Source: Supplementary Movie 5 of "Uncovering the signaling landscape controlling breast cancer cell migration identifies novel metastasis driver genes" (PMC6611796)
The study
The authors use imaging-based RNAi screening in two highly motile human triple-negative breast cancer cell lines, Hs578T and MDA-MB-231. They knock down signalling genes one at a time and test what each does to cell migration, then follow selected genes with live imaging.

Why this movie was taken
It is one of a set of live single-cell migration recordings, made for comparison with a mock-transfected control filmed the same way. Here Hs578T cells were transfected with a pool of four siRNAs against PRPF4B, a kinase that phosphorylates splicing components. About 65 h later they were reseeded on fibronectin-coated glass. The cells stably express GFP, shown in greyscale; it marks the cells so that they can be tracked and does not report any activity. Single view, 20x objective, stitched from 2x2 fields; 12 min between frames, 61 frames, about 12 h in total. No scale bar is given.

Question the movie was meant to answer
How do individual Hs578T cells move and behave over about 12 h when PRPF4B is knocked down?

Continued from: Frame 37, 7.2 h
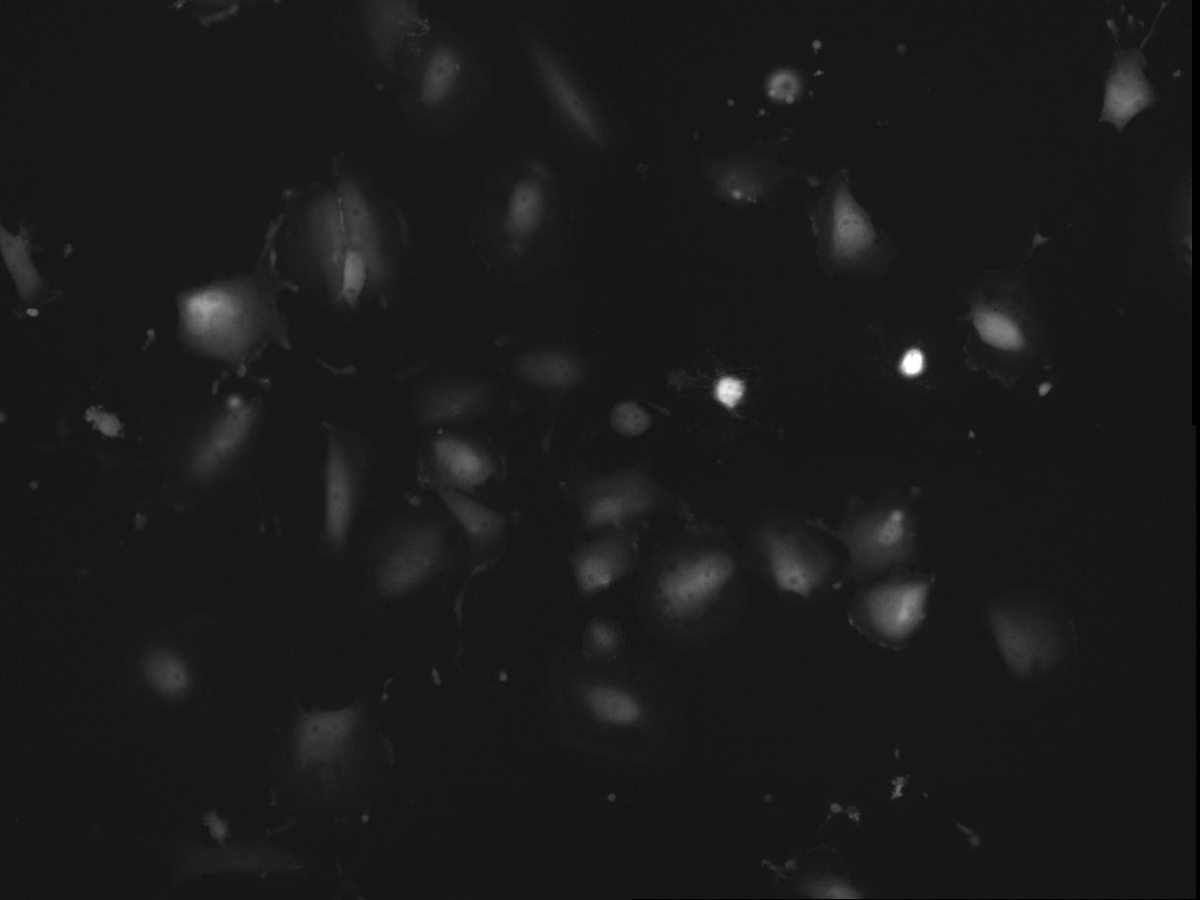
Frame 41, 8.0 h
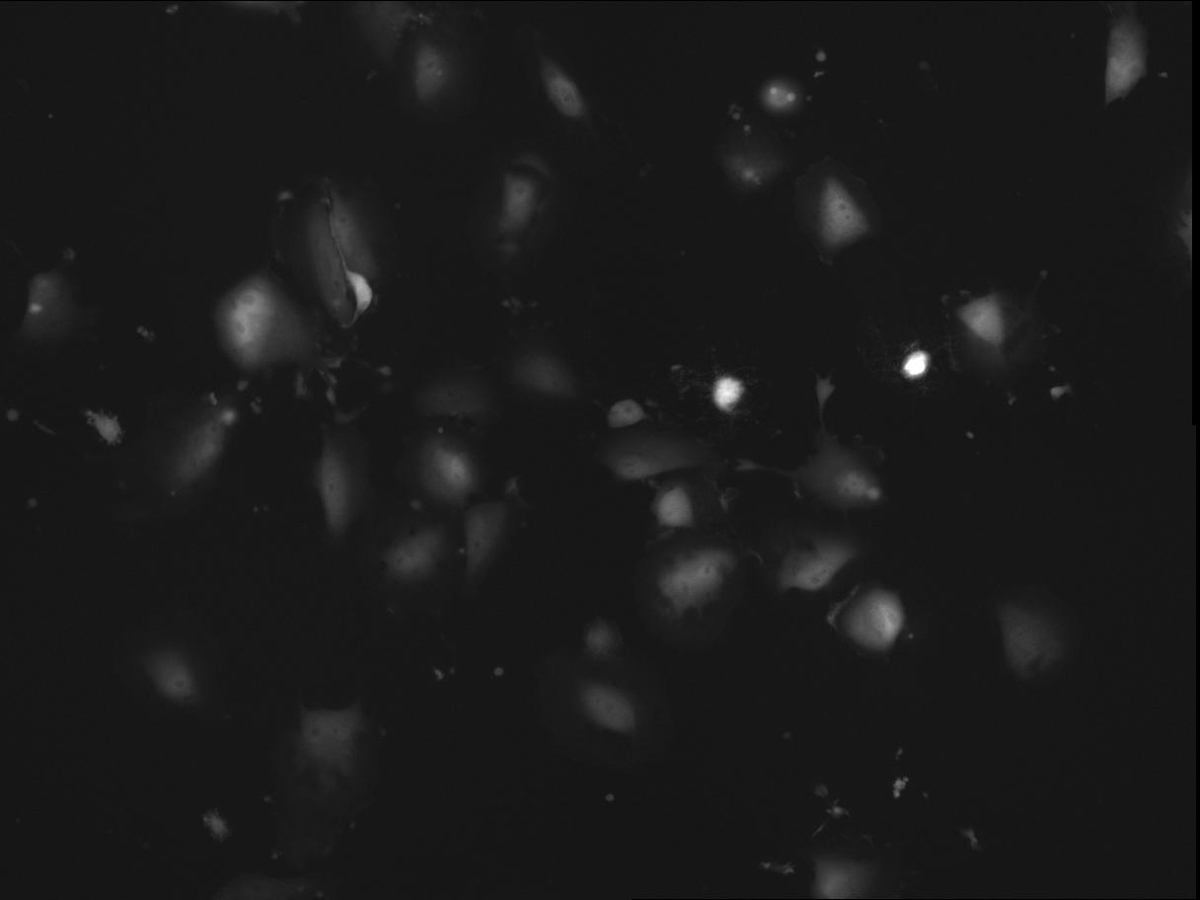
Several PRPF4B-depleted cells now travel by testing directions and pulling the body into one of them. The right-edge cell, which has crawled about three body lengths inward and now lies just above the ruffling cell, throws up a long, branched process by 7.4 h, far faster than its body moves. By 8.0 h this branching cell has followed up and left, with a flared tip still extended and a second process reaching toward a neighbour; the flared ends probably anchor while myosin contracts.

Left of it, the smaller lower-central cell stretches into a spindle by 7.6 h as it slips past a broad, nearly stationary neighbour, then compacts. The upper-right cell loses its branches as it reaches the top edge, and the left-edge cell moves inward. The central pair's lower cell retracts its downward process, so that was not a lasting front.

Rounding spreads to a second spindle. The long, previously immobile one near the top centre is still extended at 7.4 h and has drawn in to a short, brighter body by 7.8-8.0 h. The recently rounded cell shows fine radiating strands, probably retraction fibres left by its former spread margin. About 1.6 h after rounding it remains undivided, making ordinary mitosis less likely, though delayed mitosis or death remains possible.

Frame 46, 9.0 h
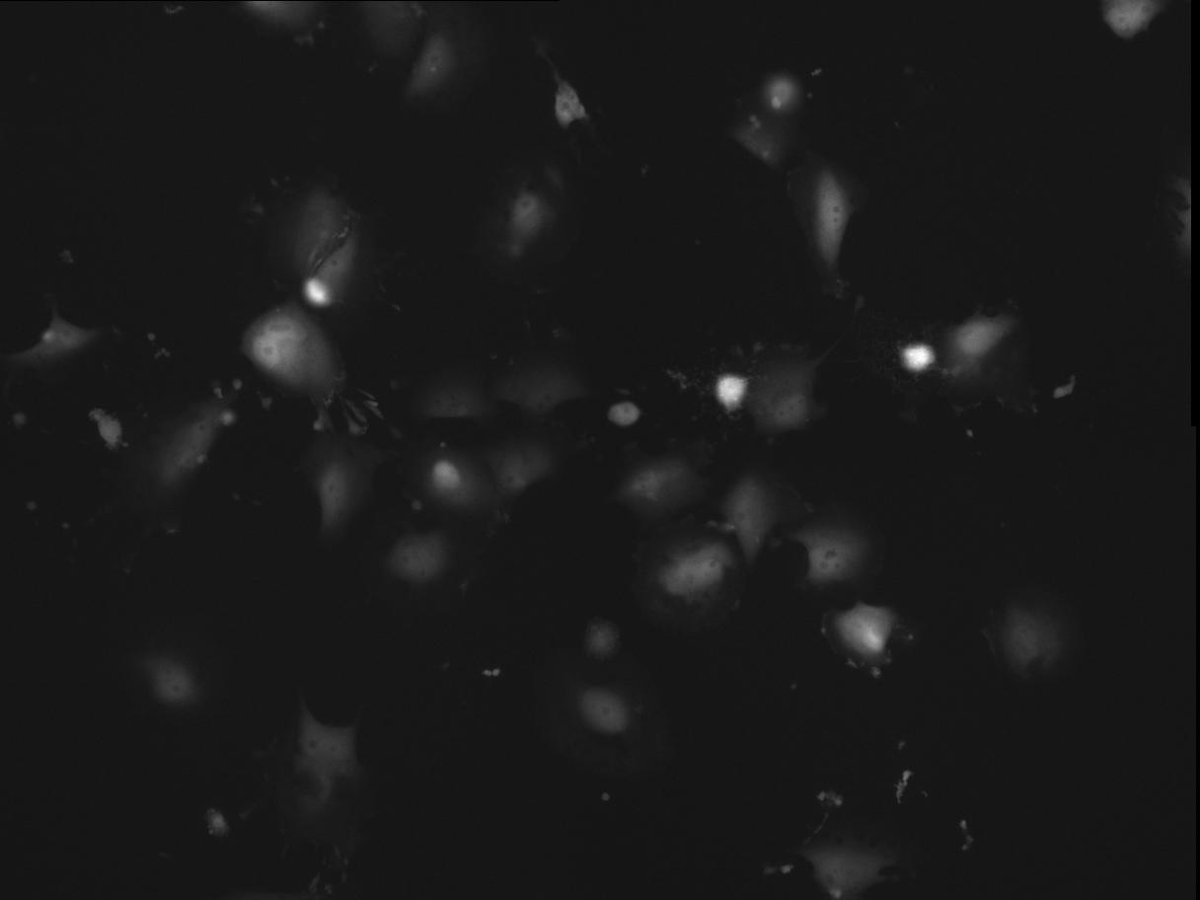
The PRPF4B-depleted cells still convert a trial process into travel when their rear releases. The branching cell loses its side process, extends a long upward process with a flared tip at 8.4 h, then spreads a lamella and pulls its body up beside the spiky cell by 8.8-9.0 h. The lower cell of the central pair sends up a long process at 8.2 h, and its body follows. The small lower-central cell becomes a spindle again and shifts rightward, leaving a pointed lower tail.

Contraction dominates elsewhere. The ruffling cell keeps a smooth margin until 8.8 h, then turns angular and concave by 9.0 h, probably because actomyosin pulls the edge in between remaining adhesions. The middle cell of the upper-left trio bends into a bright crescent at the end of its neighbours' cleft by 8.0-8.4 h and is a bright ball by 8.6 h, probably squeezed out of the shared space. The bright left-hand cell moves toward it. The top-centre spindle has shrunk to a small bright body on a thin tail, a loss of spreading rather than travel.

The recently rounded cell remains single about 2.6 h after rounding, making ordinary mitosis still less likely. The spiky cell stays put.

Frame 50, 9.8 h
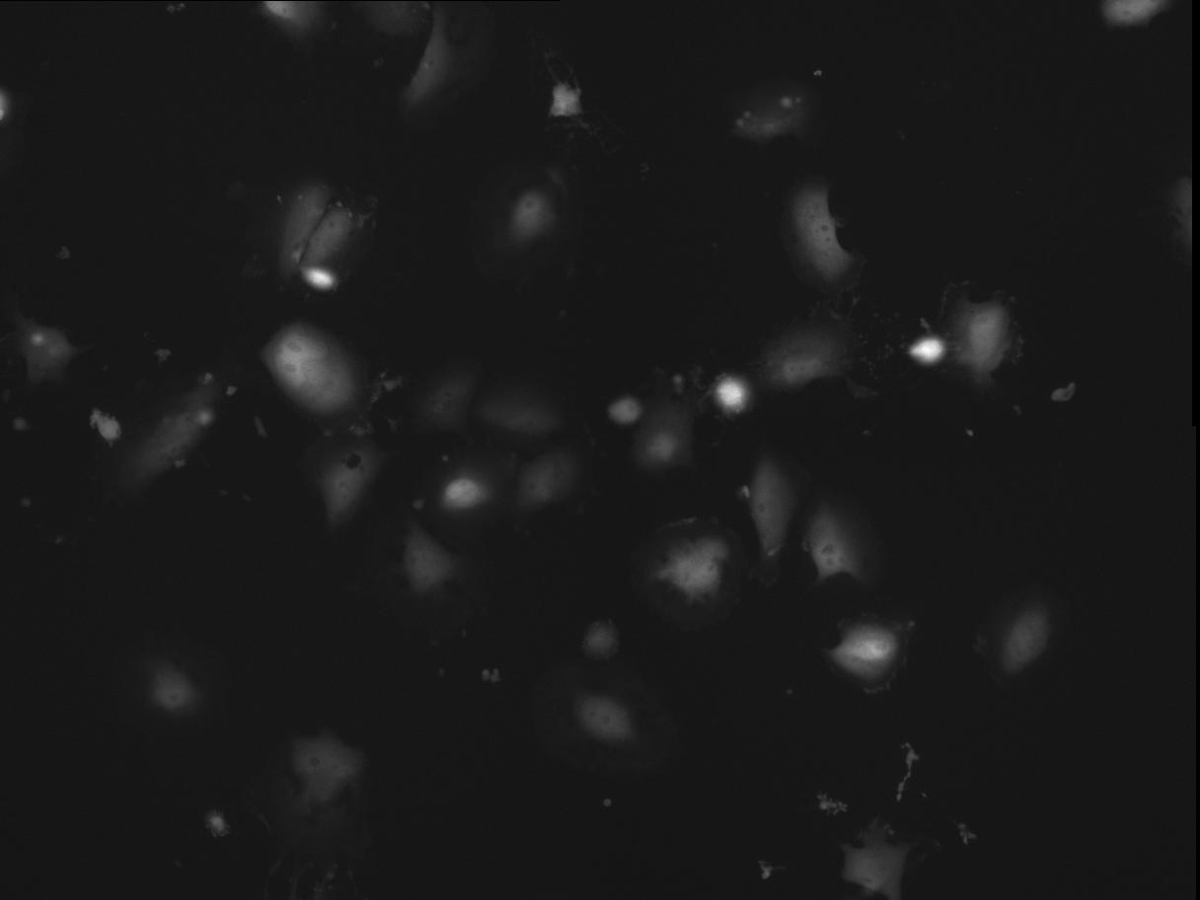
PRPF4B-depleted cells keep sampling directions, and the branching cell shows how one is chosen. By 9.2 h it has several processes pointing up and to the right. It then spreads toward the upper right, and by 9.6-9.8 h its body has moved past the spiky cell, leaving few branches. The anchored branches probably pull until one side wins.

The upper cell that was crescent-shaped at 4.6 h narrows to a spindle by 9.2 h, then bends again with a lamella opposite a concave edge, which suggests its polarity has turned sideways. The larger lower-central cell, here the central-cluster cell, swings its axis upward and advances. The small spindle beside it retracts its lower tail, then extends a flared tip there, so that end can protrude again. The ruffling cell is a smooth oval by 9.2 h, so its angular contraction was brief. The bright left-hand cell now moves down and right, away from the trio.

A round body near the top, which a granular flat cell had reached by about 8.6 h, disappears between 9.6 and 9.8 h. Most of its GFP goes at once and the flat cell does not brighten, but its bright granules stay in place on or in that cell. It has therefore probably burst or been torn away, leaving remnants, rather than flattened. The recently rounded cell tapers but remains undivided, and the top-centre spindle is now a compact body with retraction fibres.

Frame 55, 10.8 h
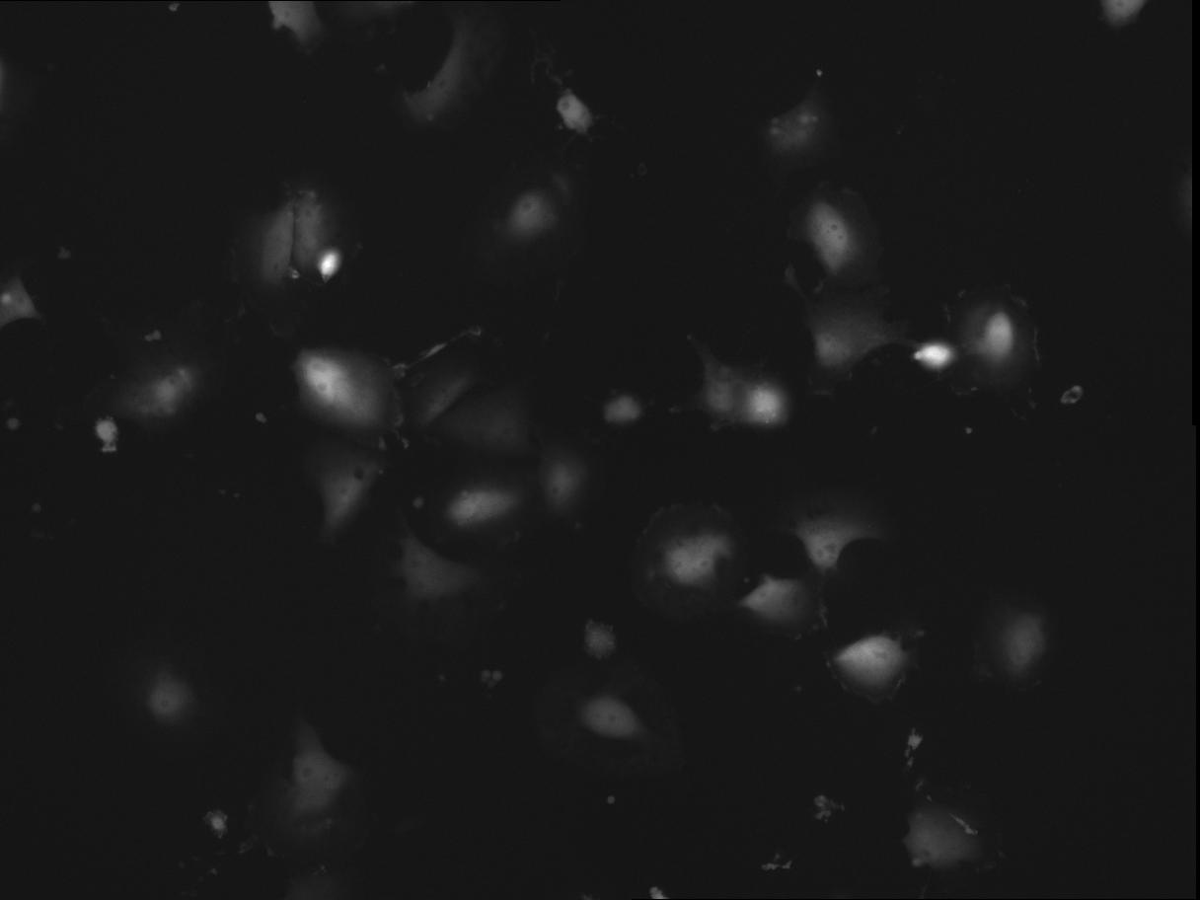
PRPF4B-depleted cells still swap front and rear within an hour, and the small spindle shows the full cycle. Its lower flared tip enlarges by 10.2 h, then the upper tail lets go and the body shifts down by 10.6 h; by 10.8 h it is a wedge pointing sideways. Slow front-building followed by fast release suggests rear adhesions set the pace.

The upper-right crescent fills in its concave edge by 10.0-10.2 h and becomes an oval with a thin surrounding lamella, so the sideways polarity I inferred at 9.8 h did not last. The branching cell compacts, extends back to the left at 10.4 h, then spreads right toward the recently rounded cell, which is still undivided after 4.4 h, making ordinary mitosis very unlikely.

The central-cluster cell reaches the spiky cell by 10.2-10.4 h, and that long-stationary cell then shifts the same way. It also blurs steadily while its total GFP stays constant, so it is probably being lifted off the substrate intact as the crawling cell pushes against or under it. The bright left-hand cell keeps moving down and right, and the bottom-edge cell travels up and right, while several broad cells stay put.

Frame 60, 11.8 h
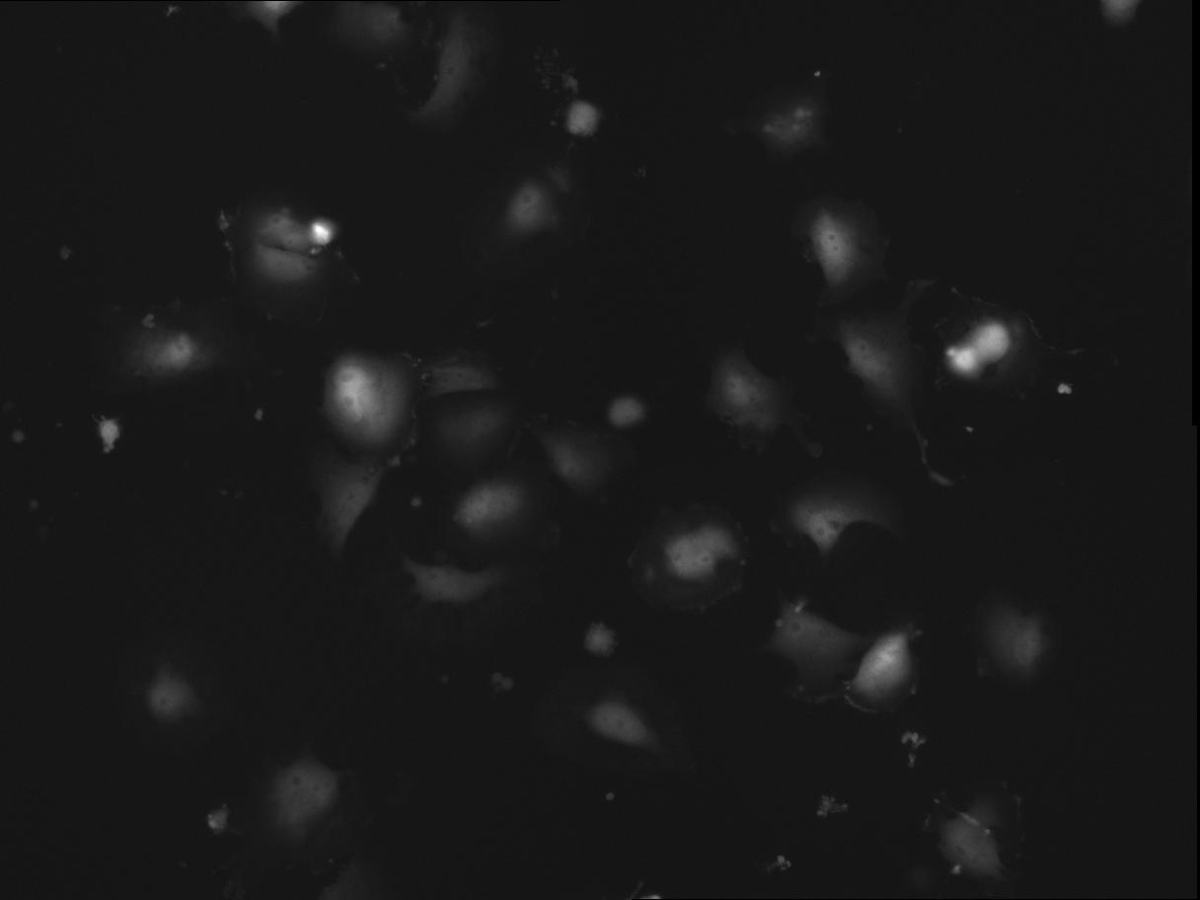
The PRPF4B-depleted cells keep protruding and contracting to the end, and contact can turn this into joint movement. In the upper-left trio, the cleft between the two flat cells swings counterclockwise from upright at 10.8 h to nearly horizontal at 11.8 h, while the bright ball rides up beside it. The group therefore turns together, probably because adhering cells crawl in opposite directions around each other.

The branching cell withdraws from the recently rounded cell, drops a long process with a flared tip by 11.2 h, and elongates along it by 11.6-11.8 h. Process-building again precedes body movement. The small wedge-shaped cell slides down against the ruffling cell, leaving a curled remnant at its rear.

The recently rounded cell reaches the oval right-hand cell, which also compacts among radiating fibres. They resemble dividing daughters but were separate beforehand. The spiky cell is gone by 11.0 h, within one 12 min interval, and the central-cluster cell that had been lifting it is no brighter afterwards. It therefore probably detached rather than flattened. Several broad cells remain in place. Motility clearly persists, but whether knockdown reduces it requires the control.

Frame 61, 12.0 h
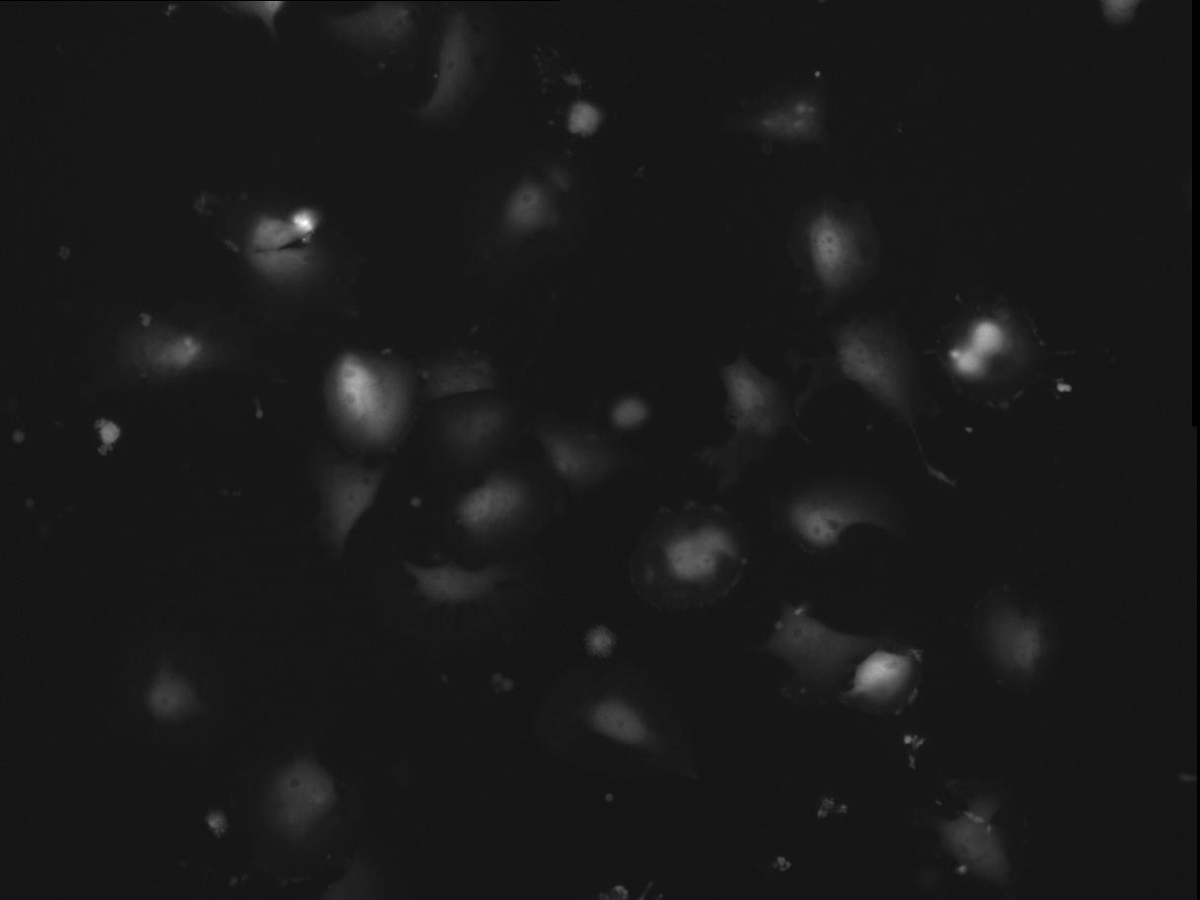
The PRPF4B-depleted cells are still swapping fronts and rears in the last 12 min, so motility has not run down by 12 h. The branching cell pulls in its upper process while the flared lower one stays anchored, and its body shifts slightly that way, as expected when the rear adhesions give way before the front ones. It also throws a thin forked process sideways toward the central-cluster cell, so it has not settled on one front. The central-cluster cell thins its lower-right tail to a strand and spreads a faint lamella to the lower left, probably a new competing front.

In the upper-left trio, the bright ball moves further around, the upper flat cell draws in and brightens, and the cleft tilts and opens beside the ball, so the joint turning continues while neighbour contact loosens there.

The two compact bodies on the right steepen their shared axis, within a more complete, thin circular margin. At least one is therefore still attached or respreading, which argues against simple detachment, though whose margin it is remains unclear. The ruffling cell rounds up slightly beside the wedge-shaped cell, while many broad cells barely change.

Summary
These cells move by spreading actin-driven fronts over fibronectin, anchoring them, contracting and releasing the rear. After PRPF4B siRNA the whole cycle still operates, but fronts often rotate, compete or outrun the body. The upper-right cell held a distant lamella from 2.2 to 4.2 h, then advanced to where it had lain by 5.6 h and reached the top edge by about 8 h. The right-edge cell crawled about three body lengths inward by 8 h and is the same cell as the branching one, which then followed its trial processes past the spiky cell. The bright left-hand cell hardly moved for 3.4 h, then travelled roughly three body lengths by 12.0 h. Several broad cells stayed almost in place throughout. Rounding and loss ran alongside. The bright round cell of the first pair lost its GFP between 1.8 and 3.2 h, and its neighbour survived as the ruffling cell. Spindles collapsed from 6.2 and 7.6 h and did not respread by 12 h, and the trio's middle cell became a ball by 8.6 h. Round bodies vanished at 7.2, 9.8 and 11.0 h, the last being the spiky cell.

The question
Under PRPF4B siRNA the population is mixed. Some Hs578T cells crawl several body lengths, many protrude and repolarise with modest net movement, and several broad cells remain nearly stationary. Travel is clearest in the upper-right cell (0.0, 3.4, 7.2 h), the right-edge/branching cell (0.0-9.8 h) and the bright left-hand cell (3.4-12.0 h); poor persistence in the ruffling cell (3.4-12.0 h); near-immobility in the broad lower-central cell (0.0-12.0 h). Tracked the same way, cells here have a median net displacement of about 18 pixels in 2 h, against about 50 in the mock control film. Scenes also keep more of their pattern over 2 h here (correlation 0.48 against 0.10). So cells in this film travel less than in its control. The movie answers how these cells behave, but only partly why: there is one film per condition, the control is denser, automatic tracks make errors in crowds and include some rounded bodies, and knockdown per cell is unknown. Other work is divided: PRPF4B knockdown promoted migration of transformed breast cells but inhibited 2D migration of non-transformed MCF10A cells [PMC8912934].

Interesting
First, I saw no completed division in 12 h, whereas the mock control shows at least three cells rounding for about an hour or less and splitting in two. Here rounded cells persisted for hours undivided or were lost. Death with engulfment, lysis or detachment is likely for some; a cell-cycle effect is possible, since PRPF4B supports the spindle checkpoint and its depletion let taxane-treated cells leave mitosis without dividing [PMC8912934]. Confidence is moderate that division is rarer here, low for the cause: the field has fewer cells. Histone, caspase and membrane-integrity reporters with confocal imaging would separate these.

Second, two flat upper-left cells turned together, their cleft swinging counterclockwise from upright to nearly horizontal between 10.8 and 11.8 h. They probably adhere while crawling in opposite directions. The turning is clear, its cause uncertain; cadherin blocking and traction-force imaging could test it.

Third, protrusion can precede body movement by hours, as in the upper-right cell. Slow rear release may limit travel. Confidence is moderate for the lag, low for the cause and any PRPF4B link. Imaging paxillin and myosin in knockdown, control and siRNA-resistant rescue cells would test both.

